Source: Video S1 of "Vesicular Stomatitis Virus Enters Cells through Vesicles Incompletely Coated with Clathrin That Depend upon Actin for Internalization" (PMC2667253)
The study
The authors use live imaging of single particles to study how vesicular stomatitis virus (VSV), a bullet-shaped virus of about 180 x 70 nm, interacts with the endocytic machinery of cultured BSC-1 cells. They compare clathrin structures with and without virus.

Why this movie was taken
It is part of the basic description of virus particles on living cells. It shows a portion of the bottom surface of one BSC-1 cell, with no drug treatment mentioned, by spinning disc confocal microscopy at 37°C. It is a single panel overlaying three channels: VSV labelled with Alexa Fluor 647 (blue), clathrin light chain fused to tomato, tom-LCa (red), and the σ2 subunit of the adaptor AP-2 fused to eGFP (green). Red and green together look yellow. Blue circles were drawn by the authors around three example particles, not necessarily all at the same time. The printed clock runs from 00:00:00 to 00:09:57 over 200 frames, about 3 s apart; playback is 10 times real time. No scale bar is given.

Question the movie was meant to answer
How do individual virus particles behave at the cell surface over time, and what relation, if any, do they have to the clathrin and AP-2 signals?

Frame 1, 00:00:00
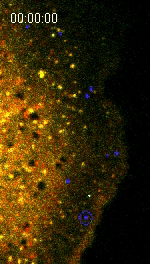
The ventral membrane of this BSC-1 cell is already studded with clathrin-coated structures, while most of the VSV particles in view are not in one. In such cells, AP-2 binds membrane lipids and cargo receptors and recruits clathrin, whose lattice helps bend the membrane into a pit. Dynamin then cuts the vesicle free and the coat comes off, usually about a minute or less after assembly began, so 3 s sampling can follow single pits. VSV is known to enter by endocytosis, and its G protein fuses with the endosomal membrane once the lumen acidifies. A 180 nm long particle is a demanding cargo for a coat that commonly makes vesicles around 100 nm across.

Small spots carrying both σ2 and LCa mark the coated structures. Patches with LCa but little AP-2, deeper in the cell body, are probably clathrin on endosomes or Golgi-derived membranes, and the dark holes are probably vacuoles or other organelles that exclude the cytosolic pool of both proteins. About eight virus spots, perhaps single virions, lie mostly over the thin cell margin, including the circled one. A few have coated spots close by, but one frame cannot separate capture from chance proximity. The movie will test whether particles diffuse, stop, and then gain coat.

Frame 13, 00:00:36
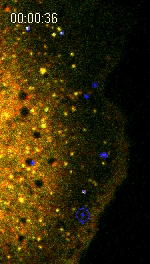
VSV particles on this one cell are now behaving differently from each other, and at least two seem to be gaining a coat where they sit. Both particles near the upper end of the cell, bare at first, gain LCa and AP-2 while barely moving, the left one from about 18 s and the right one from about 24 s. That fits a pit assembling around a held virion, although an adjacent coated spot makes the right-hand case less certain. The particle above the circled one already overlapped both proteins at 0 s, and its coat signal now looks weaker, perhaps the start of uncoating. The circled virion and the pair at the notch in the margin stay uncoated.

Two particles in the bulging margin converge and become inseparable by 30 s, suggesting mobility on the membrane. Another, deeper in and uncoated, has stepped inward by 12 s, and after a brief loss a particle appears still farther in beside a dark organelle at 18 s and remains there. If they are the same, two steps in one direction suggest motor-driven transport inside an endosome; a second particle coming into focus is not excluded.

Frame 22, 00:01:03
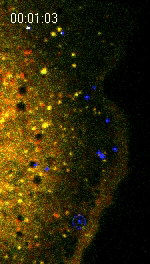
The virion just above the circled one now seems to go through the end of clathrin entry: it loses its coat, pauses, then heads inward. It still overlapped LCa and AP-2 at 36-39 s but is bare by 42 s, supporting the uncoating suggested earlier. It stays put until about 51 s, then runs in successive steps toward the cell body, reaching the dark organelles by 63 s. Free diffusion on the membrane rarely gives such persistent inward travel, so the virus is probably in an uncoated vesicle or early endosome carried by a microtubule motor, likely dynein.

Of the two particles at the upper end, the left one becomes strongly coated, as if its pit is still growing, while the other's overlap fluctuates beside a neighbouring pit. The circled virion and the notch pair remain uncoated. Two more particles appear in the bulging margin, at 39 and 54 s, perhaps newly landed from the medium. The deep particle shifts together with its dark organelle, suggesting attachment.

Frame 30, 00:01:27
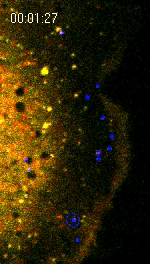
The left virion near the upper end of the cell now seems to complete clathrin entry, with the same sequence as the one before it. Its LCa and AP-2 signals, present from about 18 s, persist at 66 s, are much weaker at 69 s and are gone by 72 s, a coat lifetime of roughly 50 s. The bare particle stays put until 75 s and has shifted inward by 78 s. What is probably the same particle appears as a streak nearer the cell body at 84 s, as expected of motor-driven transport, then is lost from view. Its neighbour keeps its coat, although an empty pit beside it almost disappears by 87 s.

The merged pair in the bulging margin separates again: one virion has coat signal from about 66 s, while the other stays mostly bare, so capture is individual. The circled virion drifts slightly inward, uncoated. New particles appear in the bulge and below the circle, probably fresh arrivals.

Deeper in, one particle moves around the rim of its dark organelle, and the earlier internalised one reaches the edge of another. Both are perhaps in endosomes tethered there.

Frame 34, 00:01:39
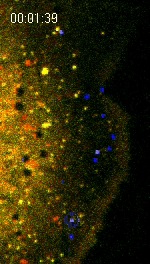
The circled virion now seems to be captured: after about 90 s without a coat, it gains LCa and AP-2 signal where it sits, faintly at 90 s and clearly by 93 s, and keeps it to 99 s. The coated spot beside it stays separate, so a new pit assembling around or beneath the virion fits better than its drifting into an existing one. The virus may have been held by receptors while AP-2 nucleated there, although the cause of the delay cannot be seen.

The coated virion in the bulge brightens in both proteins while its partner, touching again at 90 s, stays bare, supporting individual capture. The remaining virion at the upper end still overlaps its coat after about 75 s, perhaps weakening by 99 s. The particle below the circle and the outer one at the notch shift while uncoated, so surface attachment still permits movement.

Particles at the deep organelles come and go, probably by leaving focus, so their disappearance is not evidence of fusion.

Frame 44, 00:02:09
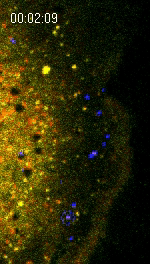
The remaining virion at the upper end of the cell now appears to repeat the entry sequence, the third to do so. It is bare by 105 s, stays nearly still until 117 s, has jumped inward by 120 s and is deep over the cell body by 129 s. Its coat lasted about 80 s, although the adjacent pit, which persists, makes that uncertain. The repeated pause suggests that the uncoated vesicle must still recruit a motor.

The coated virion in the bulge holds a strong coat until about 126 s and begins to weaken at 129 s, while its touching partner stays bare. The circled virion keeps a fluctuating coat for over 35 s without running inward, so its pit is probably unfinished.

Several bulge virions drift inward together, perhaps with cortical actin or membrane flow. Two spots beyond the margin at 120 s are probably free virions, and a bare one appears above the circle at 108 s.

Deeper in, a large virus-free AP-2/clathrin patch breaks up and disappears, so coats also turn over without virus.

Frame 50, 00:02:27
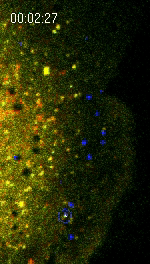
The coated virion in the bulging margin now appears to complete entry, the fourth to follow this sequence. Its remaining LCa and AP-2 signal fades by about 135 s, giving a coat lifetime near 70 s. It stays against its partner until 141 s, and by 144 s one of the two has jumped inward, while the other holds its place. The mover is probably the uncoated virion, now in a vesicle picked up by a motor, although their overlap leaves identity uncertain.

The circled virion's coat grows instead: AP-2 and LCa strengthen from about 135 s and remain strong at 147 s, almost a minute after capture, with no inward run. This supports a pit still maturing, though the neighbouring coated spot lies very close and may add signal.

A coated spot appears beside one bulge virion by 147 s, too early to call capture. The third internalised particle shifts slightly back outward, so transport is not strictly one-way.

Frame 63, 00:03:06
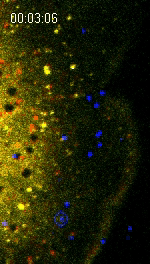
The circled virion now appears to reach uncoating, probably the fifth clathrin entry in view. LCa and AP-2 stay strong until about 177 s, are weaker at 180 s and are gone at 183 s, and by 186 s the bare virion is slightly farther in. Its coat therefore lasted roughly 90 s, longer than the minute or less typical of conventional pits, as if this large cargo delays completion. Published AP-2 lifetimes in BSC-1 cells agree: about 75 s for pits holding VSV against about 35 s for empty ones (PMC2947997). No inward run has followed yet, so scission is inferred.

The virion that left its partner at 144 s continues inward in small steps, mostly without coat, which supports transport in a vesicle. A coated spot touches it at about 156-168 s and another at 180-186 s, perhaps endosomal clathrin patches or chance contact. The coated spot beside another bulge virion is gone by 156 s without that virion being captured.

A new virion appears just beyond the lower margin at 159 s, sits on the edge by 168 s and stays there, as expected for attachment from the medium. The deep particle still shifts around its organelle, vanishing and returning.

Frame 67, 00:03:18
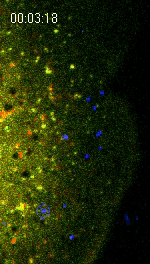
The circled virion now makes its inward run, which supports the scission inferred at 186 s. It stays almost still and nearly uncoated until 195 s, then by 198 s has jumped well toward the cell body, without an accompanying LCa or AP-2 spot. The pause after coat loss was thus about 10-15 s, similar to the earlier entries, and the abrupt start fits an uncoated vesicle that has just engaged a motor, probably dynein on a microtubule. The bare virion just above it hardly moves, so local flow does not explain the jump.

The virion that left its partner at 144 s stalls beside a small coated spot, so its transport is intermittent. Bulge virions remain bare and creep inward slowly.

The deep particle disappears by 195 s and the one on the lower margin by 198 s. The LCa-rich cell edge fades as more small AP-2 spots sharpen, so focus has probably shifted, and neither loss shows fusion or detachment.

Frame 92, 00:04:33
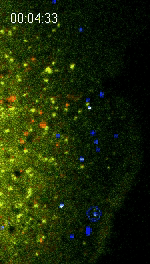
Four more virions now appear to be captured, each at its own time and where it sits, so coat assembly seems to follow the individual particle. The lowest of the three near the notch gains LCa and AP-2 first, by 234 s, and is strongly coated at 273 s while its neighbours stay bare. The innermost bulge virion and the one bare since 108 s begin around 240-250 s, the latter after more than two minutes uncoated. The newly circled virion, near the lower margin since about 210 s, has only faint coat by 273 s. None has run inward, so these pits are probably still assembling.

The virion that ran at 198 s continues much farther in by 204 s, which strengthens the case for motor transport. It then stalls beside bright coated structures and is lost by 210 s, its fate unknown. The particle lost from the lower margin is seen again by 207 s, so it had only dimmed. Another virion, thought internalised since 144 s, creeps slightly inward with fluctuating overlap, so its vesicle status is less secure.

Two bright virus-free coated structures higher up persist throughout, perhaps plaques, whereas the deep LCa-rich patch disperses by 234 s, consistent with mobile internal membranes.

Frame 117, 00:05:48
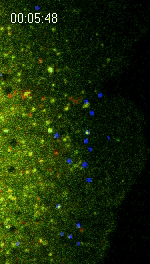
Clathrin entry now finishes for several of the virions captured in the last interval. The lowest one near the notch loses its LCa and AP-2 between 291 and 300 s, about a minute after coating began. It then creeps inward, but by 348 s it lies slightly farther out, so its vesicle status is uncertain. The innermost bulge virion is bare by 306 s, holds nearly still to about 345 s and is moving inward by 348 s, a pause longer than earlier ones, perhaps reflecting variable motor recruitment. The circled virion's coat peaks around 288-309 s and is gone by 324 s. After a small shift at 327-330 s it runs from 333 to 342 s, still uncoated, along the margin toward the bulge rather than into the cell, and stops there. A motor-driven vesicle on a track parallel to the edge could do this. Another bare particle appears near it by 348 s, its origin unknown.

Capture stays individual: in the bulge trio, the middle virion is coated from about 288 to 333 s, and the upper one gains coat from 324 s as the middle one nears uncoating. The virion bare since 108 s still has a coat after roughly 100 s, so assembly time varies widely. The bright spot below the circle separates into two virions.

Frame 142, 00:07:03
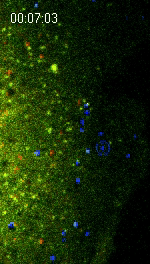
Entry and fresh capture now run side by side on the same membrane. The virion bare until about 240 s keeps its coat to 348 s, is bare by 354 s after roughly 105 s of coat, and by 360 s begins a fast inward run that carries it deep into the cell body by 366 s, one of the shortest pauses so far. In the bulge trio, the upper virion brightens in both proteins to 372-384 s and is bare at 390 s. By 399 s its site is empty and a bare particle sits nearby toward the notch, probably this virion, after roughly a minute of coat. The lower virion gains coat from about 390 s.

The notch virion beside a coated spot overlaps it from 363-372 s, and the uppermost particle and one near the lower margin also gain signal, so more pits are probably forming.

Two bare, probably internalised particles travel deeper. The first, probably the innermost bulge virion, passes an LCa-rich spot at 351-357 s and reaches a dark organelle by 375 s. The second leaves only after 399 s and lingers beside an LCa-rich spot, perhaps endosomal. Meanwhile the newly circled virion appears by 396 s and stays bare and nearly still, probably just landed.

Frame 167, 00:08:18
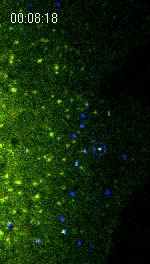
The newly circled virion is now captured, the latest of several pits to assemble around a particle that was already there. It stays bare for about 45 s after appearing, gains LCa and AP-2 faintly at 441-447 s and clearly by 450-462 s, and is strongly coated at 498 s. It hardly moves, so a new coat probably nucleated beneath it.

The virion slightly deeper than the bulge trio brightens from about 430 s, peaks near 462-489 s and weakens by 498 s, perhaps starting to uncoat. The trio's lower member also keeps a coat. The uppermost particle is bare by 429 s, about a minute after its coat appeared, and has shifted by 444 s. Near the lower margin, one virion is bare by 444 s and is probably the particle found farther in by 456-462 s, as after earlier entries, while its neighbour gains a coat and stays bright.

A bare arrival in the outer margin at 447 s remains uncoated. The particle beside the LCa-rich spot moves deeper by 462 s, then stalls. The large bright structure is much smaller at 498 s, but LCa-rich internal spots fade too, so a focus shift may contribute.

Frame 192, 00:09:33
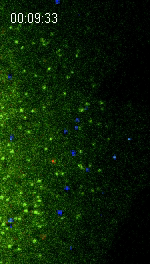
The circled virion now completes the sequence, with a detour in its last step. It still carries LCa and AP-2 at 510 s and is bare by 516 s, after roughly 70 s of coat, then stays put for about 50 s. It starts to shift at 567 s, and by 573 s what is probably the same particle lies some distance away, more along the margin than inward. A motor-driven vesicle on an obliquely running track could do this.

The lower member of the bulge trio makes a more abrupt exit. It still overlaps coat at 510 s, has jumped inward and bare by 513 s and is deep in the cell body by 516-519 s, while a small coated spot stays at its old site. That spot is either a neighbouring pit or coat left behind. The coated virion beside it is bare by 516 s and moves only slightly. The brightly coated virion near the lower margin also loses its coat around 510 s, has moved inward against a bare neighbour by 522 s, and stays with it. They may share an endosome, but proximity alone cannot show this.

Capture continues: a virion in the outer margin gains coat from about 534 s, after more than two minutes bare there, and a newer one farther out overlaps signal by about 561-573 s. The arrival of 447 s stays bare. Pits generally look poorer in LCa, probably from tomato bleaching or focus.

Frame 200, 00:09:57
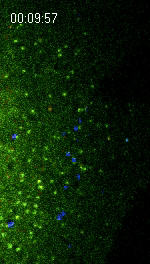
The virion in the outer margin completes the sequence, giving one of the clearest inward runs in the movie. It keeps AP-2 and LCa signal until 579 s, is bare by 582 s and holds still to 591 s. A bare particle, almost certainly the same one, then lies well inward at 594 s and farther in at 597 s, where it touches another bare particle. Its coat thus lasted about 45 s and the pause about 10 s, as expected if scission and uncoating precede motor engagement. Its outer neighbour still overlaps coat signal without moving, so that pit is probably unfinished.

The pair near the lower margin stays together as it shifts slightly, which keeps a shared endosome possible. Deeper, two particles change places around a dark organelle and touch by 597 s, as if both were held at its rim; one overlaps AP-2 and LCa intermittently, which cannot be called capture.

Across ten minutes, virions were mostly coated one by one where they sat, at unpredictable times, and most of those that could be followed moved away, usually inward, only after losing their coat.

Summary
This BSC-1 cell continually builds AP-2/clathrin pits on its ventral membrane, and VSV particles enter through pits that form where they sit. At 0 s most virions were bare. Over ten minutes virions were coated one at a time, after waits from about 45 s to over two minutes, while close neighbours often stayed bare. The first circled virion waited about 90 s, was clearly coated by 93 s, bare by 183 s and ran inward from 198 to 204 s. The second gained coat around 270 s, lost it by 324 s and then ran along the margin until 342 s. The third was coated from about 447 s, bare by 516 s and began to move at 567 s, also mainly along the margin. Coats lasted roughly 45-115 s, whereas most virus-free spots over the thinner part of the cell were dimmer and lasted about 30 s. Most virions that could be followed then paused, often for about 10 s and sometimes 40-50 s, before moving, usually inward. The runs at 360-366, 513-519 and 594-597 s are among the clearest. Scission and motor-driven vesicle transport are inferred from this order. Fusion was not seen, and particles disappearing deep in the cell may simply have left focus.

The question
The movie answers the descriptive question clearly for several particles. Individual virions sit nearly still or drift slowly, gain AP-2 and LCa together in place, lose both, and then move away. The three circled particles show this best (90-204 s, 270-342 s, 447-570 s), along with the outer-margin virion (534-597 s). The movie answers only partly whether virus causes coat assembly. In-place gain favours new pits over diffusion into existing ones, but chance nucleation is not excluded. Without inhibitors or a fusion reporter, it cannot show that clathrin is required or that these entries lead to infection. In the authors' companion movies with dynasore or cytochalasin D, circled virions stay at coated sites for about ten minutes, which supports reading coat loss and departure here as completed entry.

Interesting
First, virions usually pause between coat loss and transport. The new vesicle may need time to recruit a motor, or scission may lag behind apparent coat loss. A related study describes an abrupt inward movement before the AP-2 signal disappears (PMC2947997), and one virion here (510-516 s) left with almost no pause. I am fairly confident of the pause, not its cause. Imaging VSV with dynamin, auxilin, Rab5 and microtubules, with and without dynein inhibition, would separate these.

Second, capture times and coat lifetimes vary widely, even among touching virions. Cargo size probably prolongs assembly: published AP-2 lifetimes are about 75 s for VSV pits, 43 s for pits holding its short defective particle and 35 s for empty ones, and full-length VSV enters in partly coated carriers that need actin (PMC2947997). What sets the wait before capture, whether local receptors, particle orientation or chance, remains uncertain. Mapping receptors and new pits around bare virions would test it.

Third, bare bulge virions creep inward while the cell margin advances (compare 0, 186 and 423 s). The large coated patch meanwhile shifts outward, so stage drift alone is unlikely. Retrograde actin flow may carry receptor-bound virus; my confidence is moderate. Labelling actin and inhibiting polymerisation or myosin II would test this.

